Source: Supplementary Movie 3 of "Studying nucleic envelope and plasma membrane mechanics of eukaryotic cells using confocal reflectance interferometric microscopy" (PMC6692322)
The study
The authors build a label-free, depth-resolved interferometric reflectance microscope (about 1.5 µm depth resolution) and use it to measure nanometre-scale height changes at different interfaces of live mouse embryonic stem cells (E14).

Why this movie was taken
It is one of three animations, one per focal level of a cell: the bottom region, the nucleic envelope and the plasma membrane. This one is the plasma membrane, recorded with the focus about 9 µm above the bottom of the cell. No dye or fluorescent marker is used. Each frame is a 3D surface plot of height reconstructed from an interferogram, not a direct camera image. X and Y run 0 to 15 µm and z is in nm (axis marked 0 to 200). Colour appears to follow height, but no colour bar is given. Only the selected membrane region is plotted; the flat blue surround is masked. Single panel, 300 frames, no printed clock. The system images at about 70 Hz, but the movie's frame interval is not stated.

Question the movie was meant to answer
How does the height of this membrane region behave over time and from place to place?

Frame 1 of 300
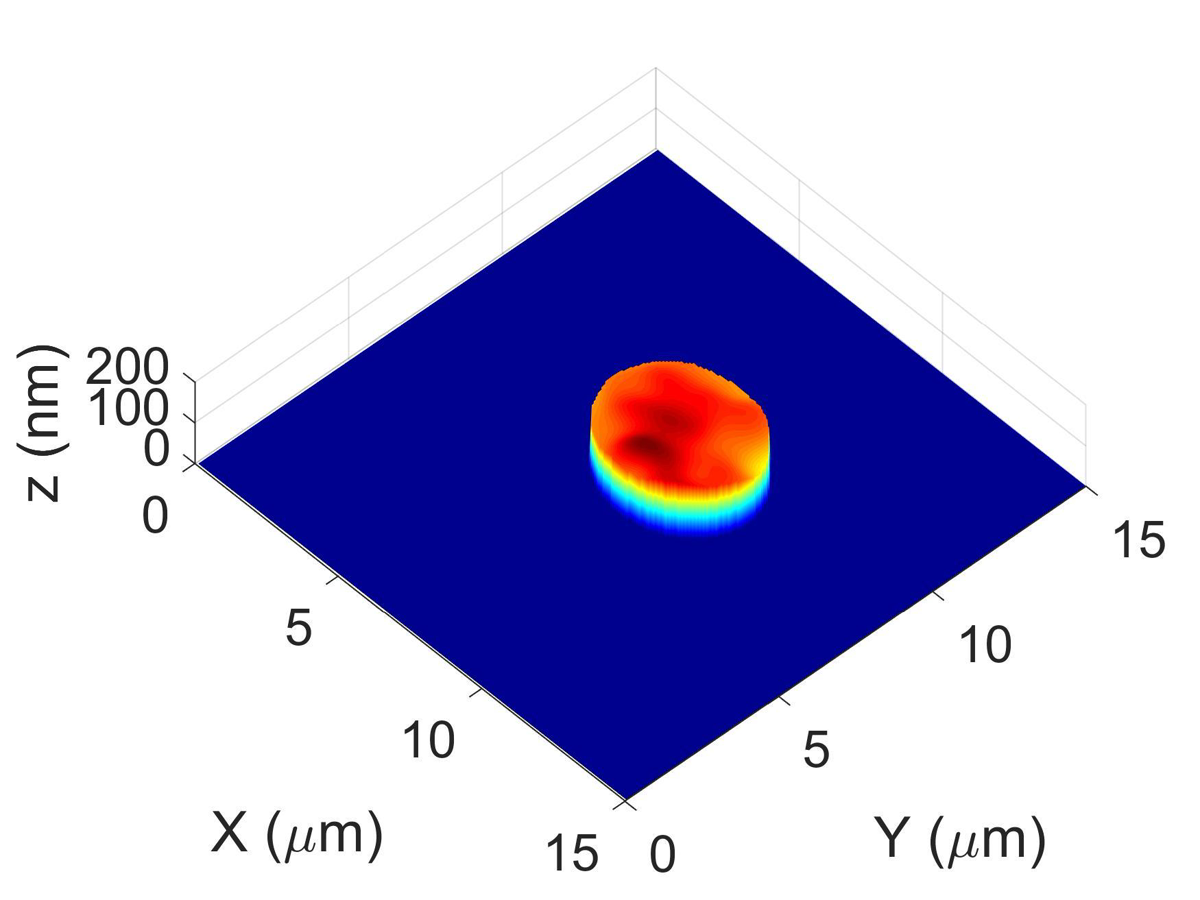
The system is the upper surface of a live mouse embryonic stem cell: a lipid bilayer a few nanometres thick, tethered by linker proteins such as ERM proteins to a thin actin cortex. From work on other cells, thermal agitation continually bends this composite, while membrane tension, bending stiffness and cortical attachment hold it back. Myosin contraction and actin turnover can add active pushes and pulls. Height changes therefore carry information about local mechanics, and the experiment asks how they vary over time and between places. Contrast comes from light reflected at the membrane about 9 µm above the cell's base, so no molecule is identified here.

At this first moment the membrane is gently uneven, not flat. Across a patch roughly 4 µm wide, two neighbouring rises, the stronger nearer one margin, stand above a broad intermediate area, and the membrane dips toward one flank. If colour follows height, the relief is probably tens of nanometres; the sheer sides are the mask boundary, not cell shape. Smooth, micrometre-scale undulations suit a membrane bending collectively with its cortex, although optical resolution also smooths finer ripples. One frame cannot separate lasting cortical topography or cell curvature from passing fluctuations; persistence or movement of these rises will help.

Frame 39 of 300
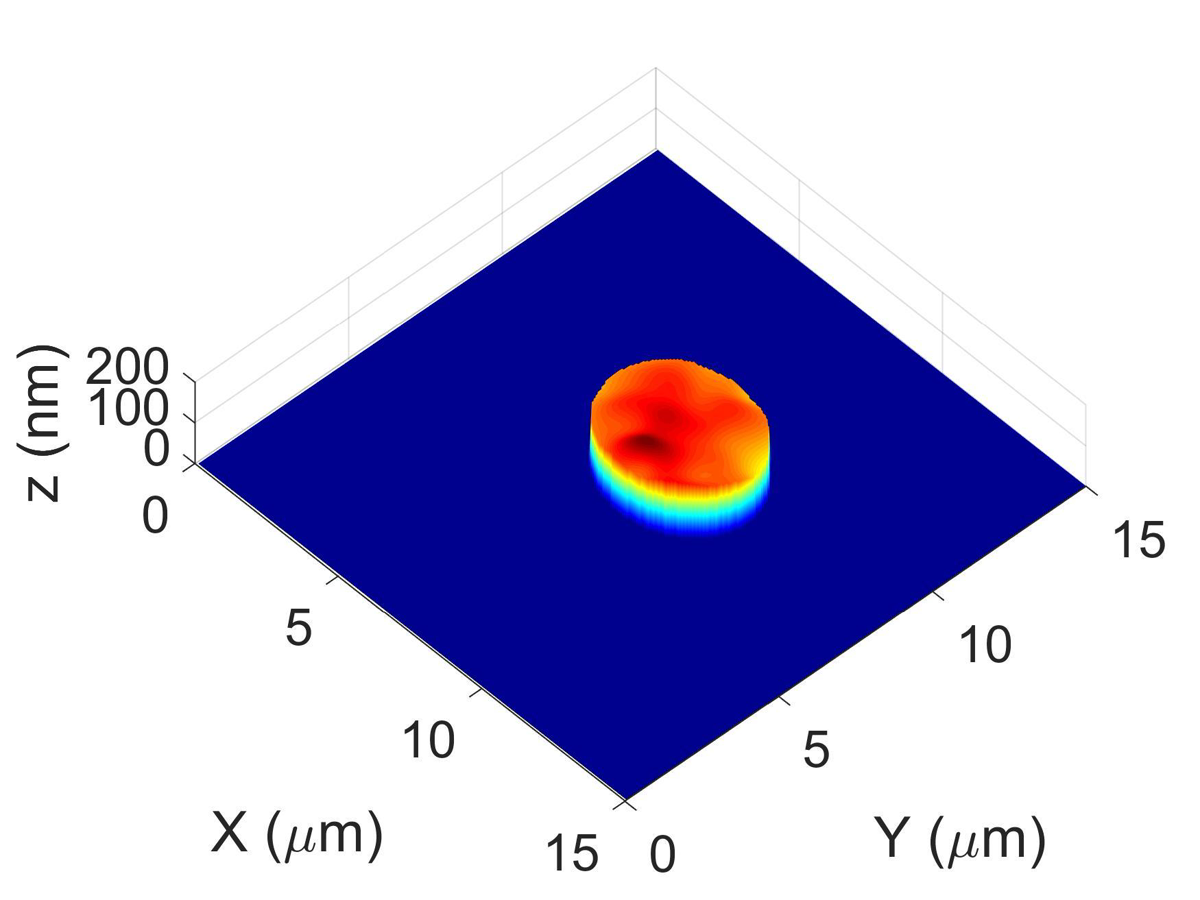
The membrane swells as a whole and is settling again, while its two-rise relief persists. Height has to be read against the z axis, because the shading is rescaled to the highest point of every frame. On that axis the patch rises about 6 nm on average to a crest near frame 20, then gives back just over half. The centre gains about 6 nm and loses half of it, and the low flank and front edge go up and down with it. The marginal rise ends about 5 nm taller and more compact, and the margin beside it, away from the low flank, climbs about 7 nm and stays up.

The patch-wide part could be membrane and cortex moving together, a pressure change beneath them, or drift of cell or focus. The unequal local changes need real bending or noise on top. At 70 Hz the interval lasts about half a second, short beside the tens of seconds in which cortical actin usually turns over (PMC6080608), so the lasting rises are probably cortical topography or cell curvature.

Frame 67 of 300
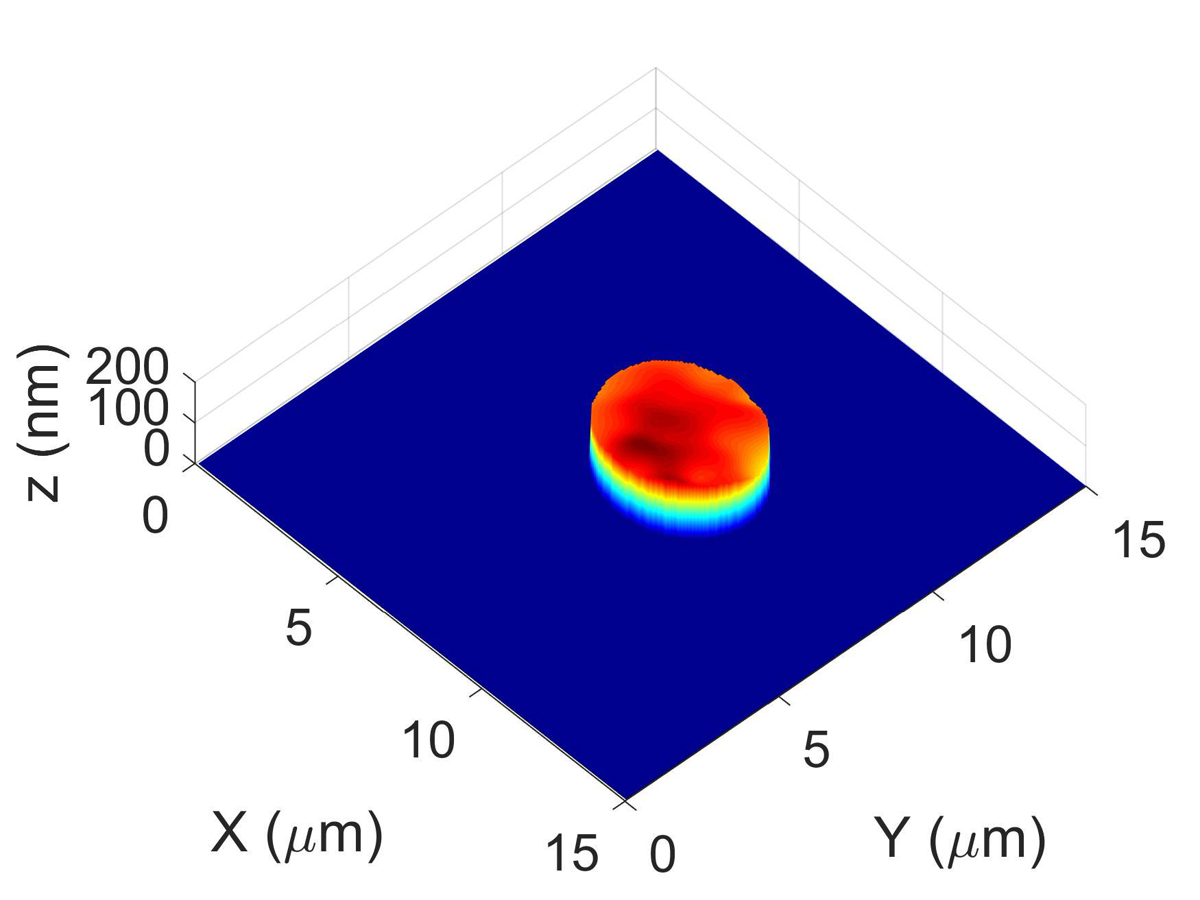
The membrane sinks slowly across the patch and keeps its relief. Average height falls about 3 nm to a low near frame 63 and regains about 1 nm by the end. The centre drops about 5 nm, mostly by frame 52, and the ground between the rises goes down with it. The low flank barely changes. In the last frame the crest of the marginal rise falls about 4 nm, while the mean height of the patch changes by less than half a nanometre. The rest of the patch therefore looks raised in the rescaled shading without having lifted.

A descent lasting about a third of a second at 70 Hz suits slow, heavily damped motion of membrane plus cortex, whether thermal or driven by actomyosin or pressure; drift of cell or focus could also contribute. The larger loss at the centre and the nearly still low flank argue against a pure vertical shift. The late fall of the marginal crest is little larger than frame-to-frame scatter at that spot, so it is weak evidence for a separate local event.

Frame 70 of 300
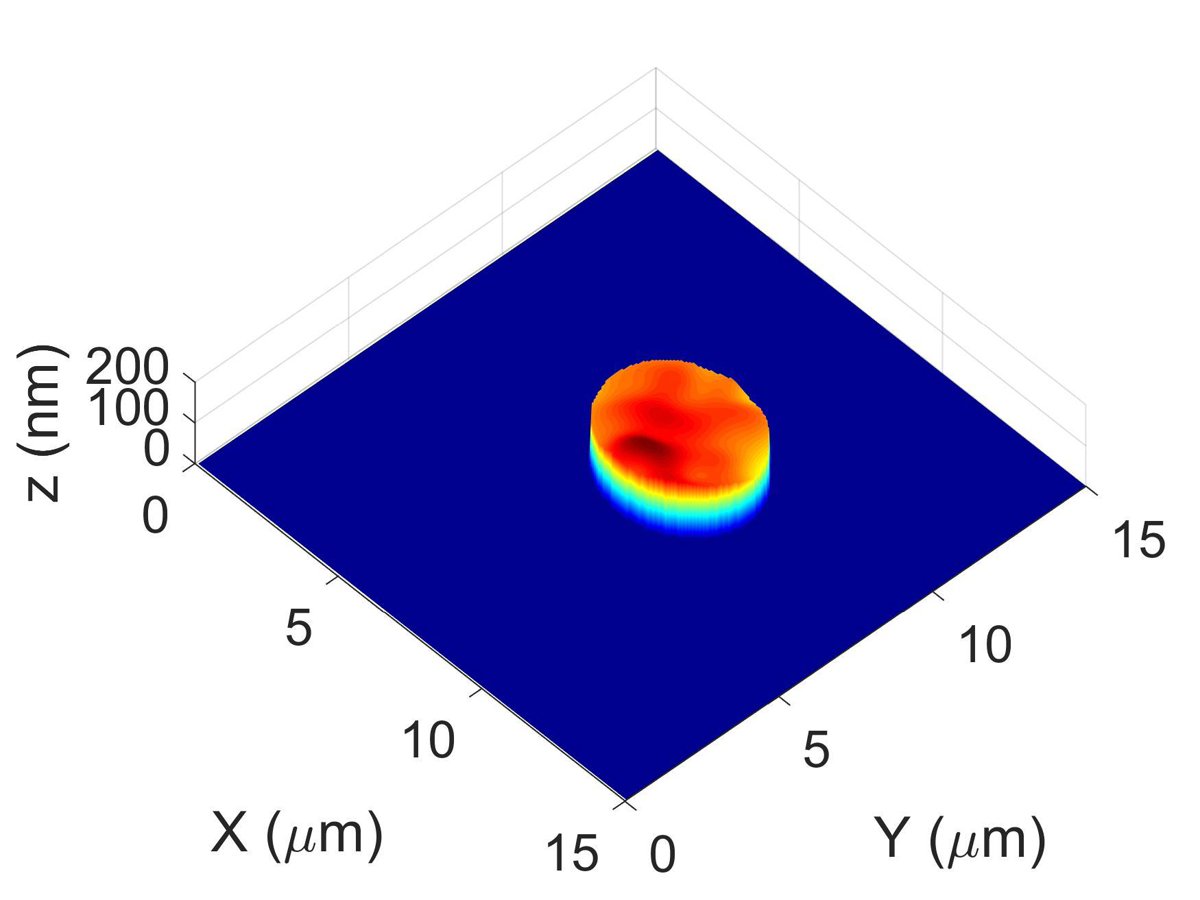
The membrane as a whole stays level, and the visible change belongs to the marginal rise. Its crest regains about 7 nm over three frames and returns to its usual height, while average patch height changes by only 0.2 nm and the centre stays within about 1 nm. A small dip deepens on the far side of the centre. Since the shading follows the highest point, the recovering crest makes everything else look lower; the patch is not relaxing.

At 70 Hz this takes about 40 ms. A local bending movement that fast is possible, because membrane and the fluid beside it can move without the cortex being rebuilt. The swing is about three times the scatter expected between two frames at this spot, so phase noise could account for part of it. The level mean argues against a focus step. The marginal rise keeps its place but not a fixed height, so it is a lasting feature with its own fluctuation.

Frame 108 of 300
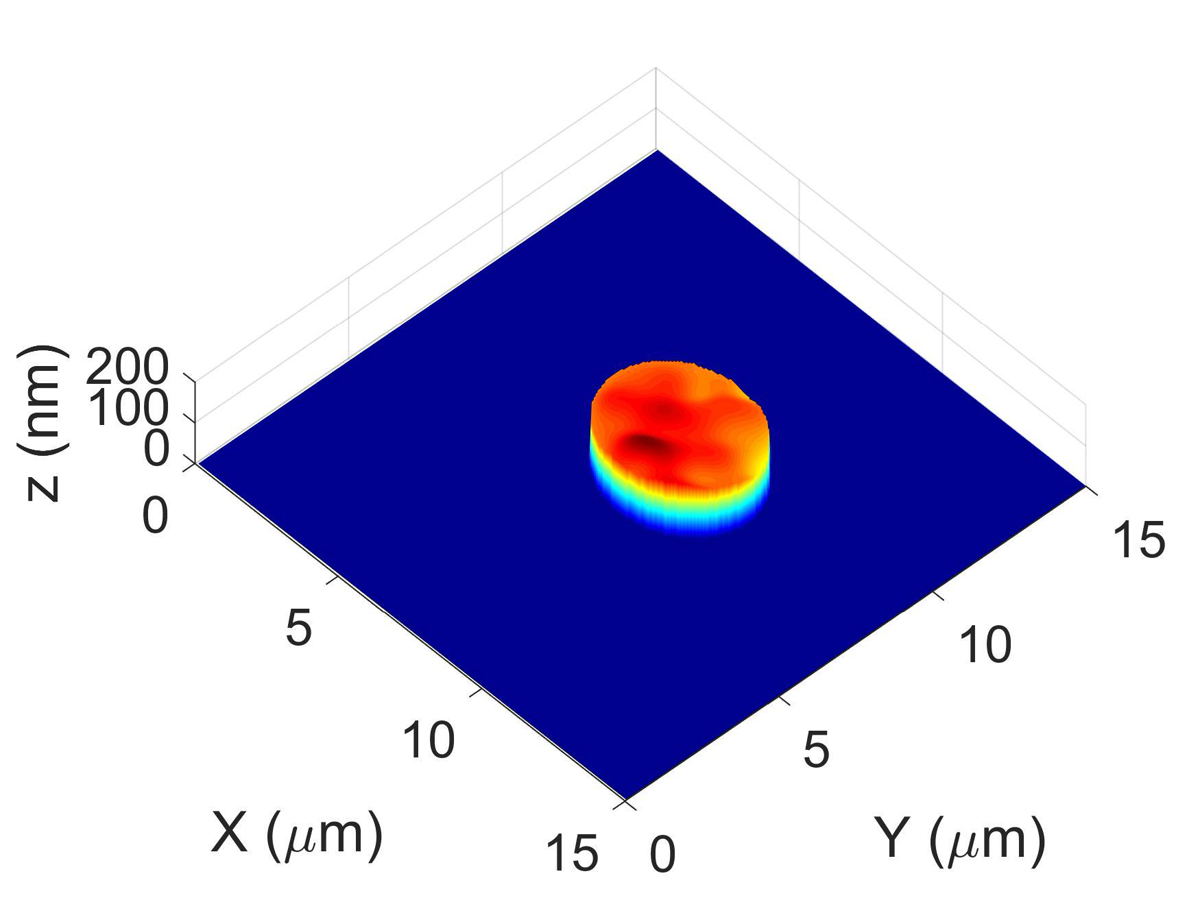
The membrane rises slightly, then sinks and becomes more finely divided. Average height gains about 1 nm to a crest near frame 80 and then falls about 2 nm. The central rise strengthens by 2–3 nm and loses most of it again. The sinking is concentrated at the front and near edges, which drop about 7–8 nm, and at the far margin, where a dip deepens by about 4 nm. Meanwhile the ground between the marginal rise and the low flank gains about 3 nm, and late in the interval a shoulder rises about 8 nm beside the centre, at the margin away from the low flank.

Rises and falls a micrometre or so apart cannot come from focus alone, and they suggest several bending modes superimposed. These may be thermal and limited by tension and cortical tethers, or patchy actomyosin forces may pull and push locally. The edge dips develop gradually over about 0.3 s at 70 Hz, a pace that leaves room for cortical drag or active force. The two rises stay in place, which still points to a cortical or curvature template.

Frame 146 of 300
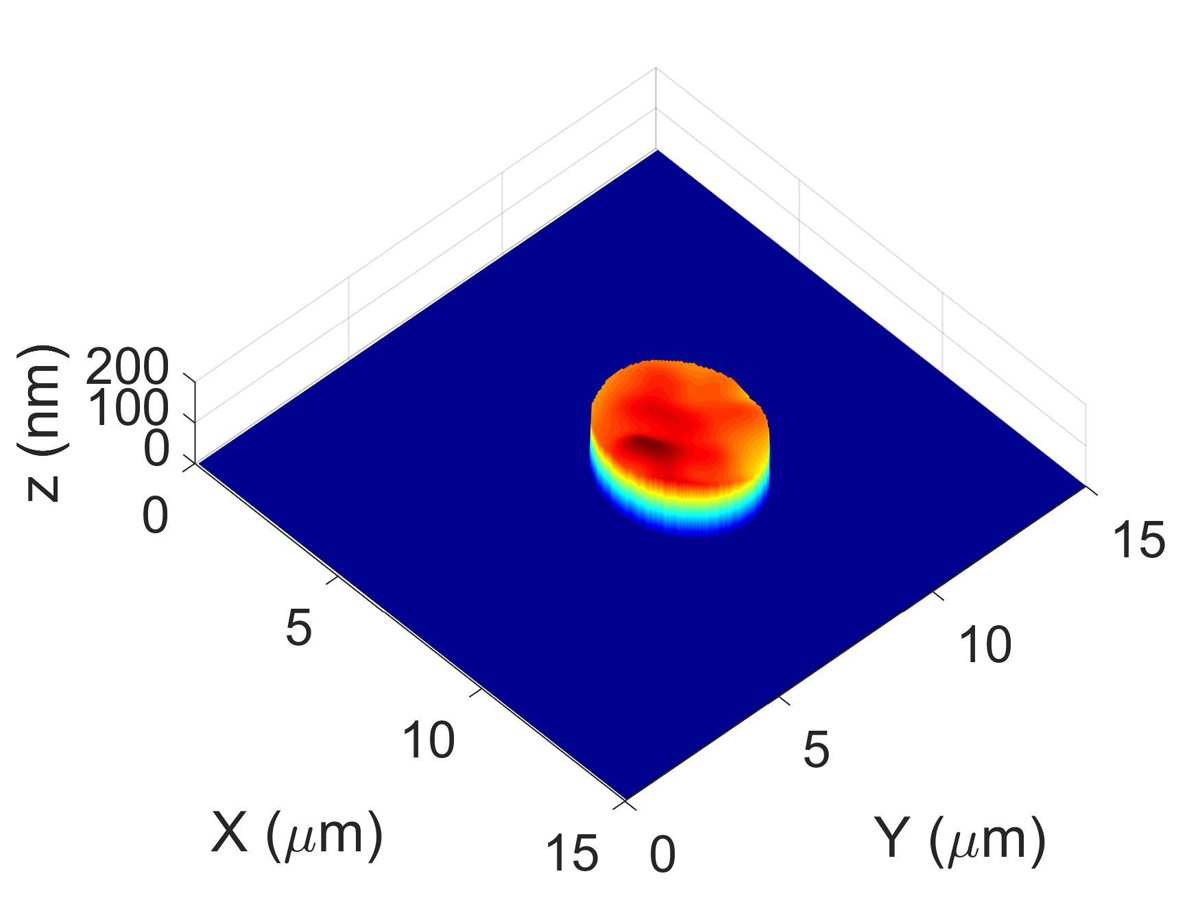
The membrane sinks to a low near frame 124 and then rises almost 5 nm on average, filling the finer dips of the last interval. Near frame 110 the crest of the marginal rise steps up about 5 nm while the mean patch height falls slightly, so this is a local sharpening. The centre weakens until about frame 120 and then recovers. The front-edge dip deepens to about 122 nm and refills by about 14 nm, the largest local change here, and finishes later than the dip at the far margin. The shoulder beside the centre drops away. The ground between the rises and the low flank is raised from about frame 135 and remains so.

Places that recover at different times, and a shoulder that falls as dips fill, argue against a focus shift alone and fit partly independent bending of membrane and cortex. At 70 Hz the far dip lasts about a third of a second, so drag from the cortex or a passing actomyosin pull is plausible. The broad recovery may also contain a whole-cell movement.

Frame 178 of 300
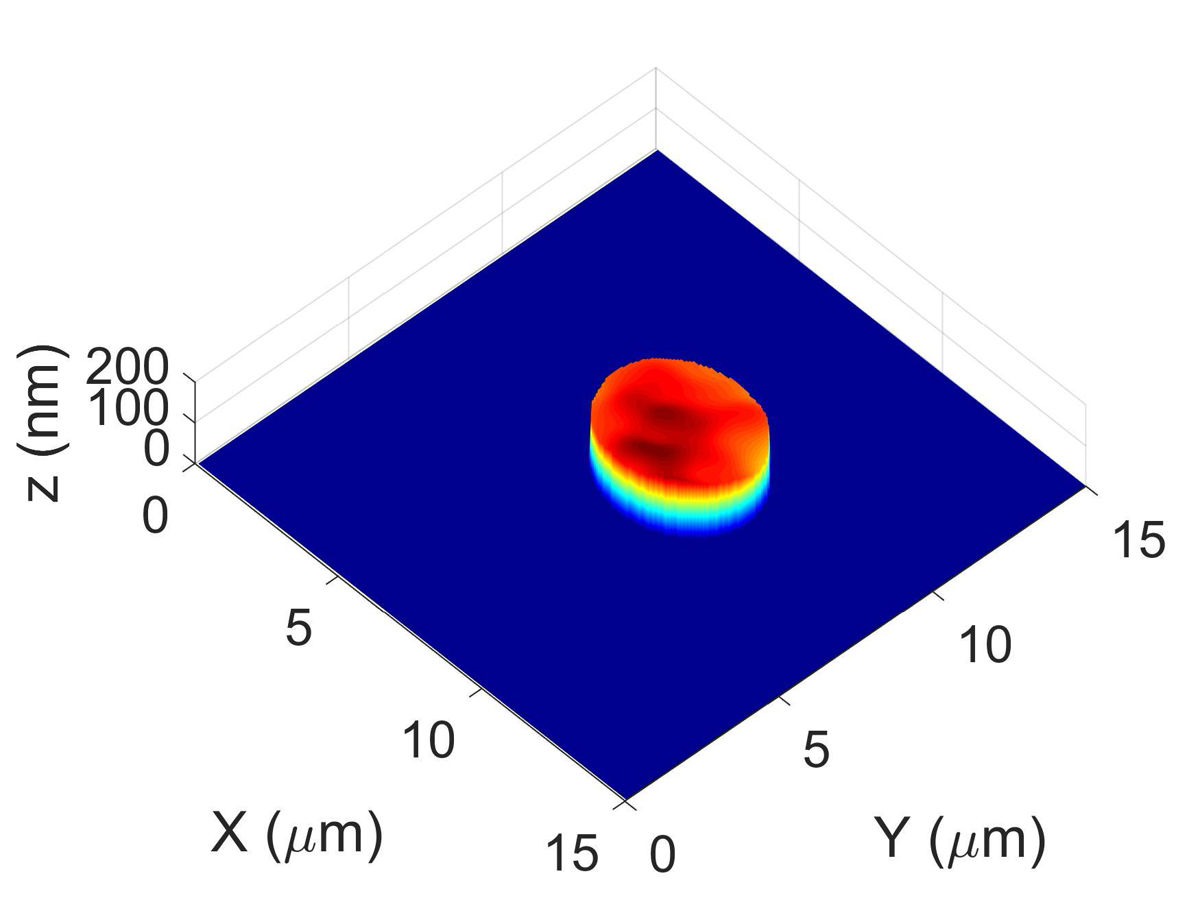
The membrane now lifts broadly. It gains a little until about frame 157, sinks about 3 nm by frame 167, then climbs about 6 nm in the last ten frames. Every region takes part, including the low flank and far margin. The centre gains most, about 8 nm over the whole interval, and extends away from the low flank as well as toward it. The marginal rise ends about 4 nm lower than it began, so the centre comes within about 1 nm of it.

Since even the low flank moves up by about 5 nm, part of this could be a whole-cell, pressure or focus movement. A fall at the marginal rise during a rise at the centre still requires local bending. At 70 Hz the climb takes about 0.15 s, gradual over many frames and fast for cortical rebuilding. Thermal bending of membrane with its cortex, a pressure change or an active push all remain possible.

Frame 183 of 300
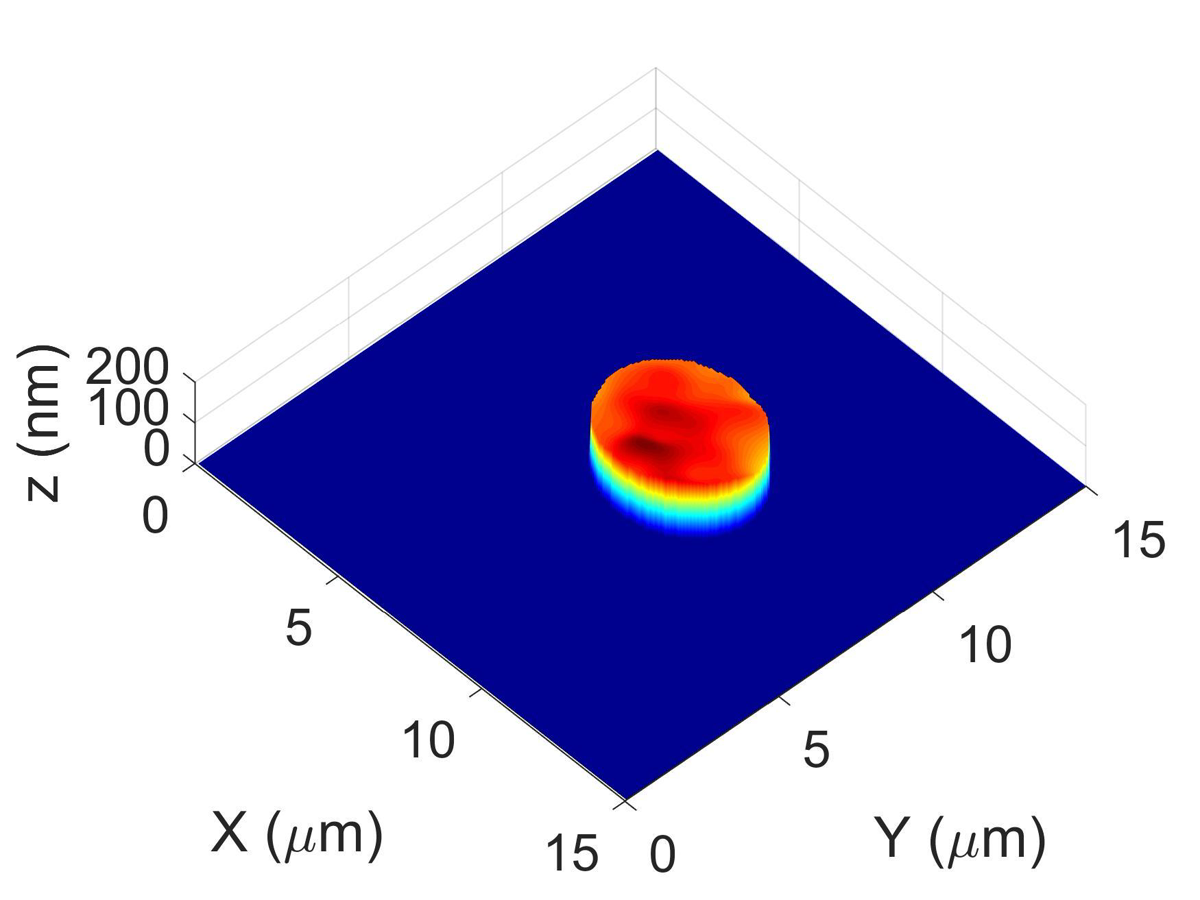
The membrane stays near the top of its swelling. Average height still gains about 1 nm to a crest near frame 180 and gives back slightly more by the end, so most of the lift remains. The marginal rise recovers about 4 nm and again stands clearly above the centre, which loses nearly 2 nm. The far margin and low flank hold within about 1 nm.

The local exchange between the two rises is only about twice the frame-to-frame scatter, so phase noise may explain much of it. The slow turn of the average is clearer. At 70 Hz the swelling has stayed near its crest for about 70 ms, which fits a slow, damped patch-wide movement better than a sharp elastic recoil. It does not separate thermal, actomyosin, pressure or focus causes.

